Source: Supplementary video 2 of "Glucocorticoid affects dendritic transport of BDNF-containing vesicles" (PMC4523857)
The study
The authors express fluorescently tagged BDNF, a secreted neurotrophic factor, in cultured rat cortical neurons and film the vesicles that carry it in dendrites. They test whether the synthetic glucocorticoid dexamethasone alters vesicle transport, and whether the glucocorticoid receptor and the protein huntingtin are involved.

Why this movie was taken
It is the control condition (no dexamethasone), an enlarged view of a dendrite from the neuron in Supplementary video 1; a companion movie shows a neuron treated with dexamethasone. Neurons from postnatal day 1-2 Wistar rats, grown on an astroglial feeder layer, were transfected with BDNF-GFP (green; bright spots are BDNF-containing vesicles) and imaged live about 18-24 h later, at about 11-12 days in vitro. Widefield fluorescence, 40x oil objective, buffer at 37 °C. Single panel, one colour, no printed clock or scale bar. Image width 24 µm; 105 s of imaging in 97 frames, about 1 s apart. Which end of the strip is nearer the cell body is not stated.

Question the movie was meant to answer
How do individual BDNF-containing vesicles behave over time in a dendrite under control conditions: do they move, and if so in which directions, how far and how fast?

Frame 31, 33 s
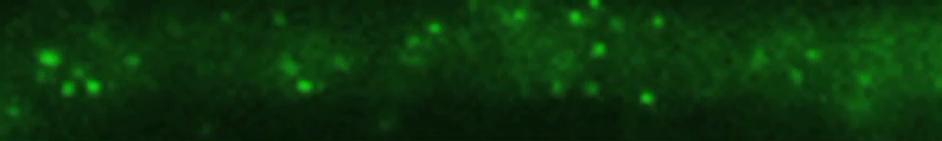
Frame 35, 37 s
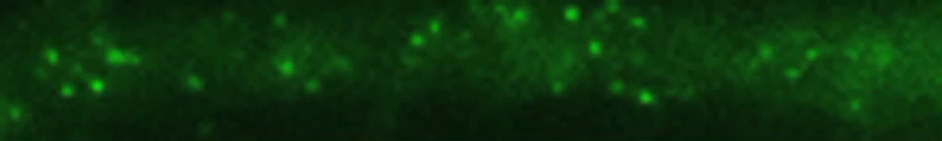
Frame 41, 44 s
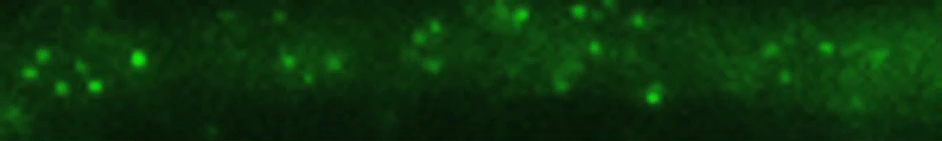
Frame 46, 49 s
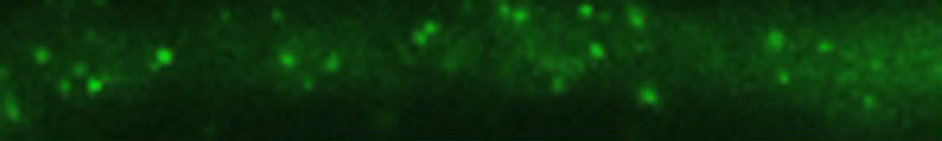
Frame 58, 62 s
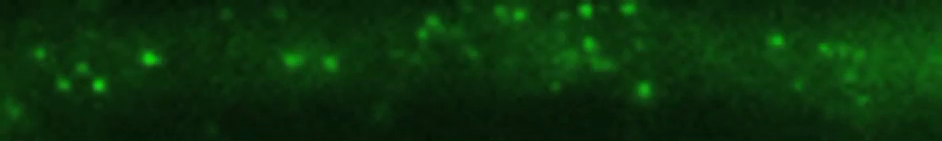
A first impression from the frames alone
A fast carrier stops on a pre-existing dim resident, the two creep together, and a dim one is left at a new place. The contact sheets show a dim vesicle parked just beyond the docked group from 0 to about 33 s. The bright carrier that leaves the group at 37 s stops at 38 s at almost this same place. The merged spot is then among the brightest in the strip. It creeps about 0.7 µm inward by 49 s, where a dim spot trails it, and later slips back. When the bright carrier departs outward at 66-69 s, a dim spot remains and holds until 105 s, roughly half a micrometre or more somaward of the original resident. The notes did not connect this stop with the older resident. Inference: the parked vesicle may have acted as a stopping point and then been dragged, through a vesicle-vesicle tether, shared motors or a shared membrane platform. This would go beyond two carriers simply passing. Crowding and 1 s sampling still allow an identity swap.

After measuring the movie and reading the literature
Moving vesicle stops at parked one, which shifts
In one dendrite a fast, bright BDNF vesicle stopped on a faint parked one, the two shifted together by about half a micrometre toward the cell body, and a faint one stayed at the new spot when the bright one left; this lasting shift was seen in 1 of 6 encounters examined, and whether one vesicle dragged the other could not be tested.

What could not be tested comes first: one colour and 1 s sampling cannot prove that the faint vesicle is the same one throughout, nor what joined the two, nor whether runs prefer to end at parked vesicles.

The sequence itself is in the movie, once. A faint BDNF vesicle sits beyond the docked group in frames 1-33. At frame 35 a bright carrier leaving the group is resolved beside it, and one frame later lies on it. After about four seconds the bright spot moves 0.75 µm toward the soma in about 8 s. At frames 46-47 a faint spot is resolved beside it while the old parking place is empty. The bright one slips back about 0.35 µm and runs outward at frames 62-64; a faint one stays about 0.46 µm somaward of its last earlier position to the end.

Brief association with a shared shift is the best reading. Residents elsewhere rarely move this fast: none of 24 other slow tracks moved 0.6 µm in 7 frames, and 2 of 55 did in Video 1. A second joint shift is visible earlier, when a carrier reaches the left docked vesicle at frames 25-26 and both move somaward by 0.6 µm or more. There, however, the one left behind slipped back to within 0.2 µm of its start, and the two are equally bright, so their identities are open.

Several measurements go the other way. In four of six encounters I examined, by eye and near the same group, no resident shift was evident. The faint vesicle did not follow the bright one back or out. It was already creeping in the same direction before contact and again later, and over 30 frames shifts this large are common, in 5 of 21 and 19 of 48 other tracks. The merged spot is 15-40% brighter than the sum for a time. A third carrier passed at frame 38, leaving room for an exchange.

The stopping-point idea is not supported: the third carrier paused where no resident was visible, and random places lie within 0.3 µm of a spot 10% of the time.

The source paper reports classes of motion and speeds, not encounters. Pausing on encounter and joint movement in axons, tandem cargo pairs that split and stalling at stationary cargo are published. What remains is a single example in one dendrite of an apparently relocated parked BDNF vesicle, needing two-colour or photoactivated imaging at 5-10 Hz.

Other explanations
(a) Independent creep with overlap by chance (about 15%). For: the resident crept before and after; shifts of 0.46 µm over 30 frames are common (5 of 21 and 19 of 48 other tracks). Against: such shifts within 7 frames are rare (0.3-0.5% of windows), and this one coincided with the contact. The tracker loses residents that jump more than about 10 px, so the rarity may be overstated.
(b) Identity swap (about 18%): the resident was taken by the third carrier at f37-39, and the faint spot left later came from the bright carrier or the passer. For: 1 s sampling, the passer, flux excess at f38-40. Against: matching faint-spot flux. In the left encounter the two spots are about equally bright, so a swap there cannot be excluded at all.
(c) Dendrite drift, focus or repeated frames (under 2%): neighbours stay put, frame differences continuous.
(d) Over-fitting of two Gaussians: real below the PSF, since isolated spots also give 5-6 px pairs; only f35, f46-47 and f62-64 are relied on.
(e) Fusion then fission: not excluded, no positive evidence.

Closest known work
Nearest opened: PMC3103415 (passages read): in axons, two presynaptic vesicle classes move together more than chance, share pause sites, and pause more on encountering the other. Same: pausing on encounter and joint movement. Differs: axon, two cargos in two colours, 10 s sampling, randomised controls.
PMC10645962 (passages read): label-free tracking in COS-7 cells; cargo pairs in tandem, a rear cargo trailing within about 350 nm, collisions, pairs or trimers splitting. Same: trailing pair and later separation at similar distance. Differs: not neurons, cargo unidentified.
PMC6823667 (review, passages read): stationary cargo can impede moving cargo in neurites (citing Sood 2018, which was not found in the search, and Che 2016; Che 2016, PMC4695265, could not be opened).
PMC4523857 (source, opened): motion classes only.
What is left as new: one example of a parked BDNF vesicle apparently left at a new site in a dendrite after a visit. Not found in searches of titles and abstracts.

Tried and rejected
Time alignment with Video 1: no monotonic match. Unbounded fits diverged; a mis-specified Laplacian spoiled the spot scores in a check and all of a check, so those are discarded (shape fits in a check and all of a check stand). Sub-PSF two-Gaussian positions in f37-44 and f48-61 not used. In a check the event's own track follows the blended bright centroid, so its 0.59 µm is not a measure of the faint vesicle. Randomised run-ending test not done: too few fast runs. The 6 encounters were chosen by eye, not by a blind rule.

